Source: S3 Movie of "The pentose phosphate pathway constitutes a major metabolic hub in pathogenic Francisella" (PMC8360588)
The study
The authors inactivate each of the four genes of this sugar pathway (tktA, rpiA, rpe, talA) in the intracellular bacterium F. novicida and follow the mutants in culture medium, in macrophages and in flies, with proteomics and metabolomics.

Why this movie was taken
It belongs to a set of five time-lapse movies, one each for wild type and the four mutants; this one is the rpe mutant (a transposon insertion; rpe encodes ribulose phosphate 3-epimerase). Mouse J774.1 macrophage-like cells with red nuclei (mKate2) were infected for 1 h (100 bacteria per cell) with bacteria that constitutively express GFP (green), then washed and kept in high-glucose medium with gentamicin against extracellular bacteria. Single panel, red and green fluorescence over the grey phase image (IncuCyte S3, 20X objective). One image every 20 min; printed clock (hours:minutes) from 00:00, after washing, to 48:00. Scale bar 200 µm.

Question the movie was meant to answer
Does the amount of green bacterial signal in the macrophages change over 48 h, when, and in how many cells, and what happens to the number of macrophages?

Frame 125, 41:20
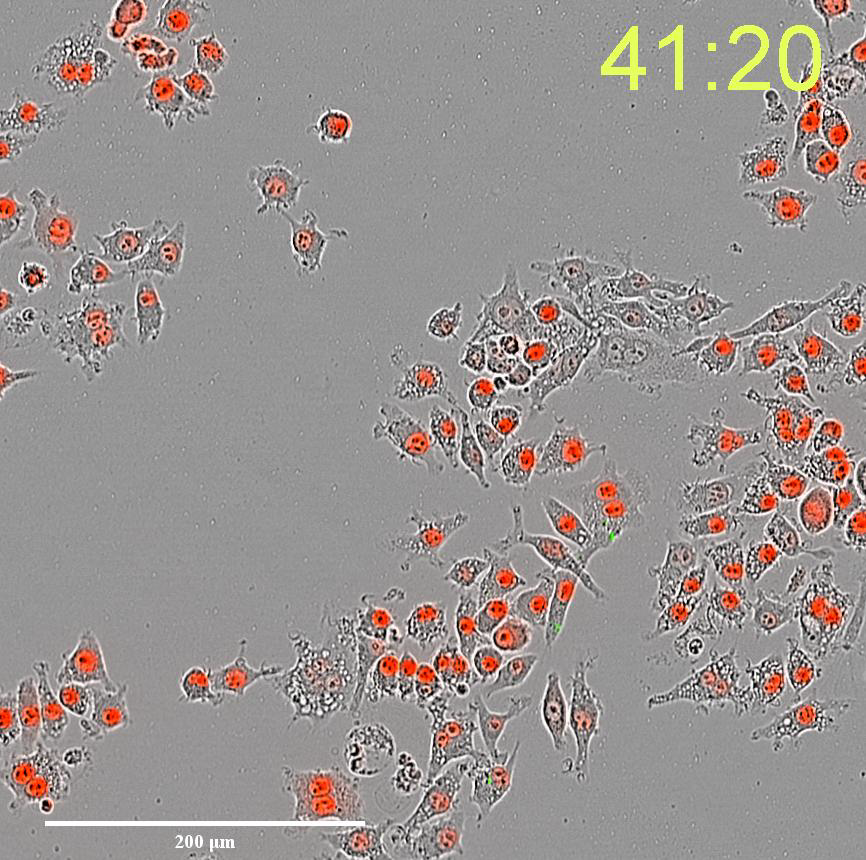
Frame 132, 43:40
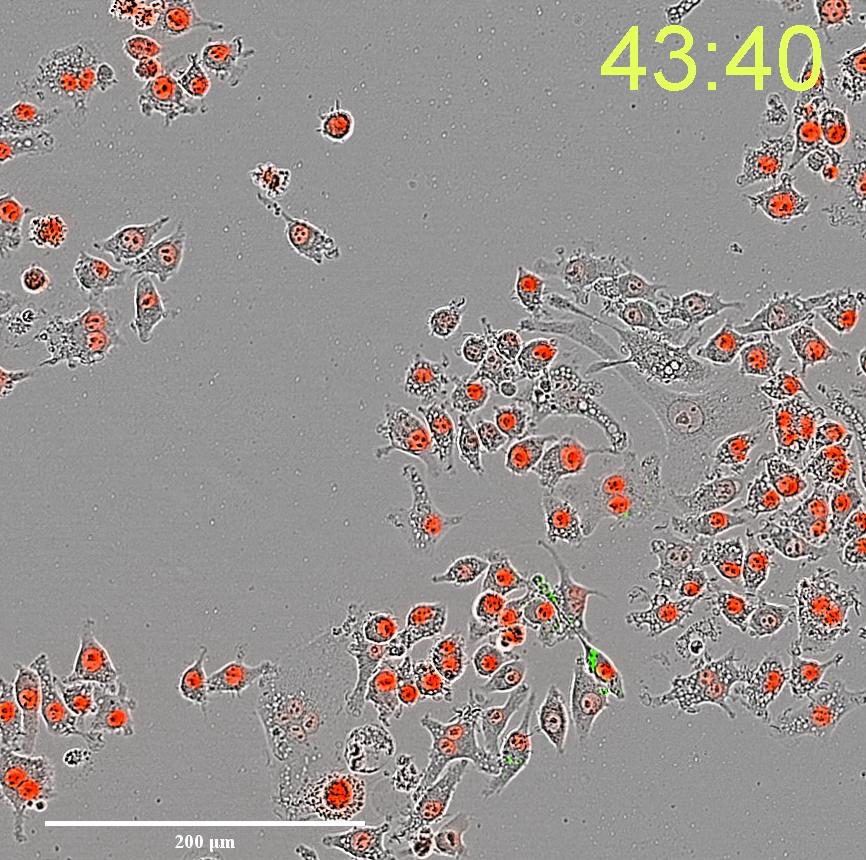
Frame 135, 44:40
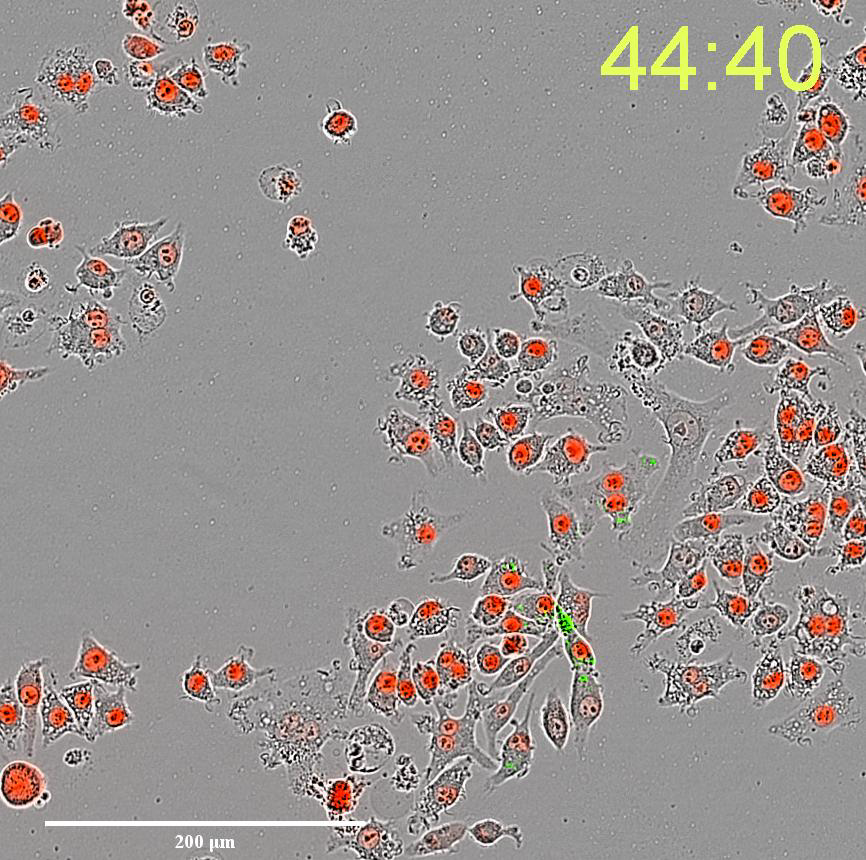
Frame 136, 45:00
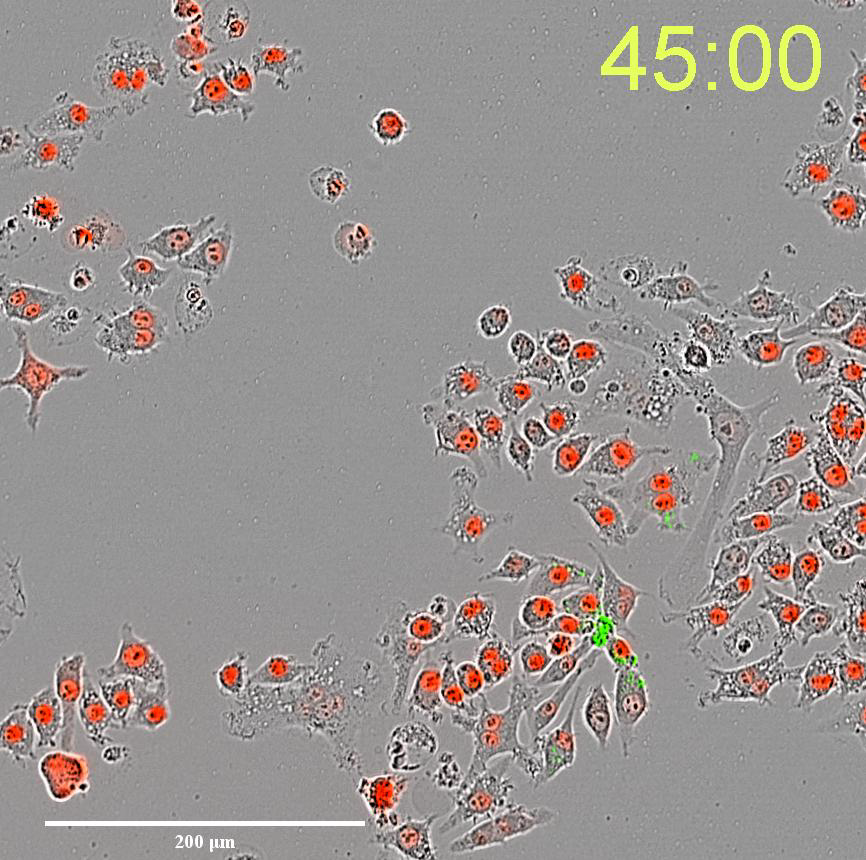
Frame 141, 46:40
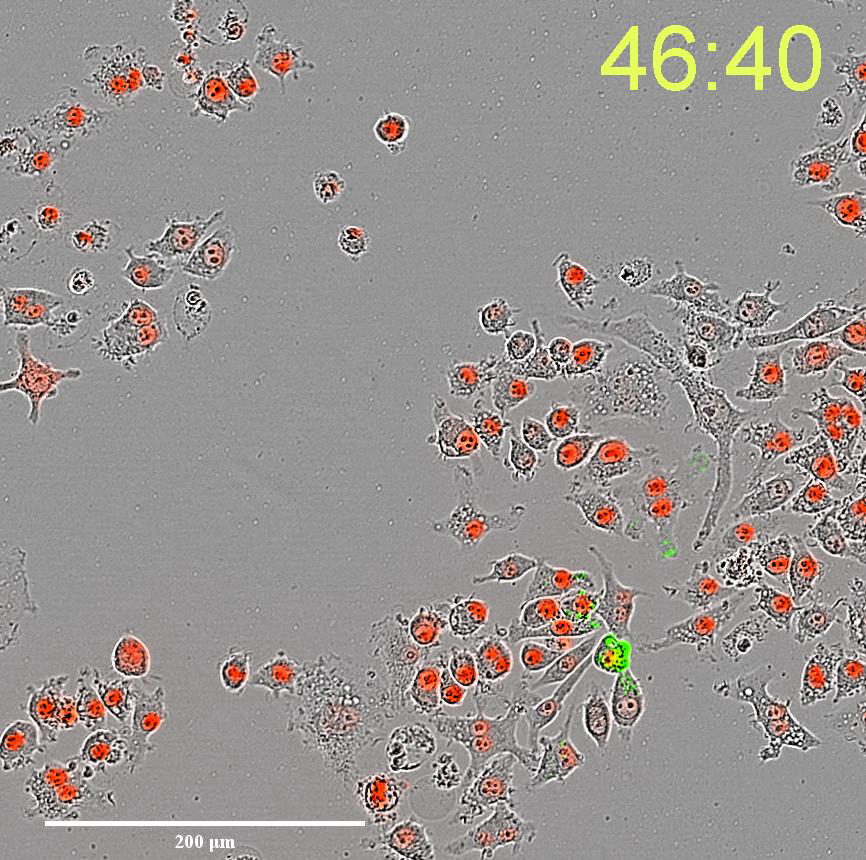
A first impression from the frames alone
Once started, the GFP rise is fast, which suggests a long lag followed by near-normal growth rather than slow growth throughout. Seen in the notes' measurement: summed GFP rises about eightfold from 42:00 to 45:00 after tens of hours with no sustained rise. Taken at face value that is about three doublings in 3 h. Inference: the defect may act mainly on entering growth (phagosome escape, metabolic adaptation), or the growing bacteria may have bypassed the block. Host contraction, focus and a detection threshold inflate the apparent rate, so the true rate is probably lower.

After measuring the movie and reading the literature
Late green burst fast, but growth rate unproven
In one cluster of macrophages (one of one seen in this film) a sugar-pathway mutant becomes visible after about 36-39 hours and its green signal then climbs about as steeply as in one wild-type cluster, but the display cutoff and spread into neighbouring cells mean the film cannot show that the bacteria waited and then grew normally, and the paper already reports the late regrowth.

Two things needed to prove lag then normal growth are missing: raw green images calibrated to bacterial number, and more than one rpe focus. This movie has one, so the claim stays undecided.

Francisella lacking Rpe hardly shows in these macrophages for a day and a half. One elongated macrophage in the lower central group then fills with green bacteria. The rise is real: the group's signal grows 9.1-fold from 42:00 to 45:00, while a same-size control box stays flat. But the 45:00 frame is blurred after a field jump; later clean frames give 1.25-1.32 h per doubling. Specks sit in the host's tails from about 36:40. From 39:00 to 46:20 the doubling time is 1.28 h [1.17-1.40], shorter with a higher cutoff. Rounding of the host at frame 130 produced no jump. Neighbours carry green from about 43:20-44:00, so the sum covers several hosts; contact transfer of Francisella is known.

At equal signal, one wild-type focus doubles in 1.36 h, one rpiA focus in 1.31 h and two talA foci in 0.67 and 0.91 h. The rpe rise is thus not slower than that wild-type focus, but slower than talA. Wild type itself is unstable: 0.87 h early, 2.12 h later across the field. A second rpiA focus takes 4.46 h and a wild-type cluster 3.25 h, and of two further green rpe hosts, one appeared suddenly and one stayed dim.

Lag cannot be told from hidden growth. The movie is an overlay with a cutoff; a simulation allows true doubling times from 1.24 to 5.55 h. The paper's counts show near-arrest to 10 h, then growth by 24 h at about 3.6 h or 2.1 h per doubling, against about 0.7-0.8 h for wild type early; these are my readings of plots. They support a lag of about 10 h, not 36-42 h, and a rate below wild type. Confocal counts reach 54 spots per infected cell by 24 h. Late phagosome escape is disfavoured: about 11% of rpe bacteria overlap LAMP-1 at 10 h. Suppressors and the authors' metabolic switch are untested here.

The source already states late regrowth of rpe and rpiA in a limited subset of cells and plots it. Only a per-focus slope, from one focus, is left. Observation confirmed, interpretation undecided, low interest.

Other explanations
1. True long lag, then near wild-type growth in this host (about 30%). For: slope matches 1 wild-type focus and 1 of 2 rpiA foci. Against: earlier growth is invisible here, population counts rise by 24 h, talA foci are faster, n=1.

2. Apparent speed made wholly by cutoff, focus and contraction, with no late growth (about 5%). For: threshold dependence, bad frame 136. Against: lit area, spots and peak all rise (area 91 to 1,358, spots 7 to 16, frames 127-145); rounding at frame 130 gave no jump.

3. Late phagosome escape. Against: rpe overlap with LAMP-1 about 36% at 1 h, 10.9% at 10 h, 10.7% at 24 h. Unlikely as the general cause; not tested in this host.

4. Suppressor or revertant bacteria. Not tested; no bacteria recovered. Strain is a transposon insertion. No growth of rpe in glucose CDM to 24 h argues against common suppressors. The averaged rise over sixteen images does not require one.

5. Late metabolic switch, the authors' model. Compatible, untested by this movie. A medium-wide change should affect many hosts, but few light up (inference). No restart at 24 h in bone marrow macrophages.

6. Host-to-host variation. Second rpiA focus 4.46 h [4.19-4.77] (3.33 h over frames 97-118); wild-type top cluster 3.25 h [2.82-3.84]; rpiA whole field 2.56 h. Within-strain spread is as large as between-strain spread, so one focus cannot define the mutant.

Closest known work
PMC8360588 (source, opened in part): nearest. Same late resumption of rpe and rpiA in few cells, as population averages; what is left as new is only a per-focus slope from one focus.

PMC4786427 (opened at passages): live J774 cells passing GFP Francisella (LVS) to neighbours by contact, both cells appearing viable; resembles the neighbours turning green here; not about growth rate or metabolic mutants.

PMC6247087 (listing only): mutants defining carbon pathways for Francisella intracellular growth.

PMC10478088 (listing only): Listeria in macrophages, only a subset of bacteria start replicating.

PMC9600446 (listing only): M. tuberculosis growth rate varies between macrophages with iNOS activity.

PMC11838505 (listing only): Listeria growth rate per focus by time-lapse, slowing later in infection.

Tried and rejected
Whole-field thresholded sums in all five movies and floor-subtracted whole-field fits in four, the latter mixing several foci. Plain G-B rejected because red nuclei add to it. Sharpness and field shift exposed frame 136 as a bad endpoint. Host-only circle too noisy at 45 px. Simulation did not fix the absolute doubling time. A second green host at upper right (0.51 h) was a fit dominated by zeros and sudden appearance of signal; a third, lower host stayed dim (about 800-3,300) and fell to about 1,000 by frame 145, i.e. no sustained growth. Raw fluorescence is unavailable.

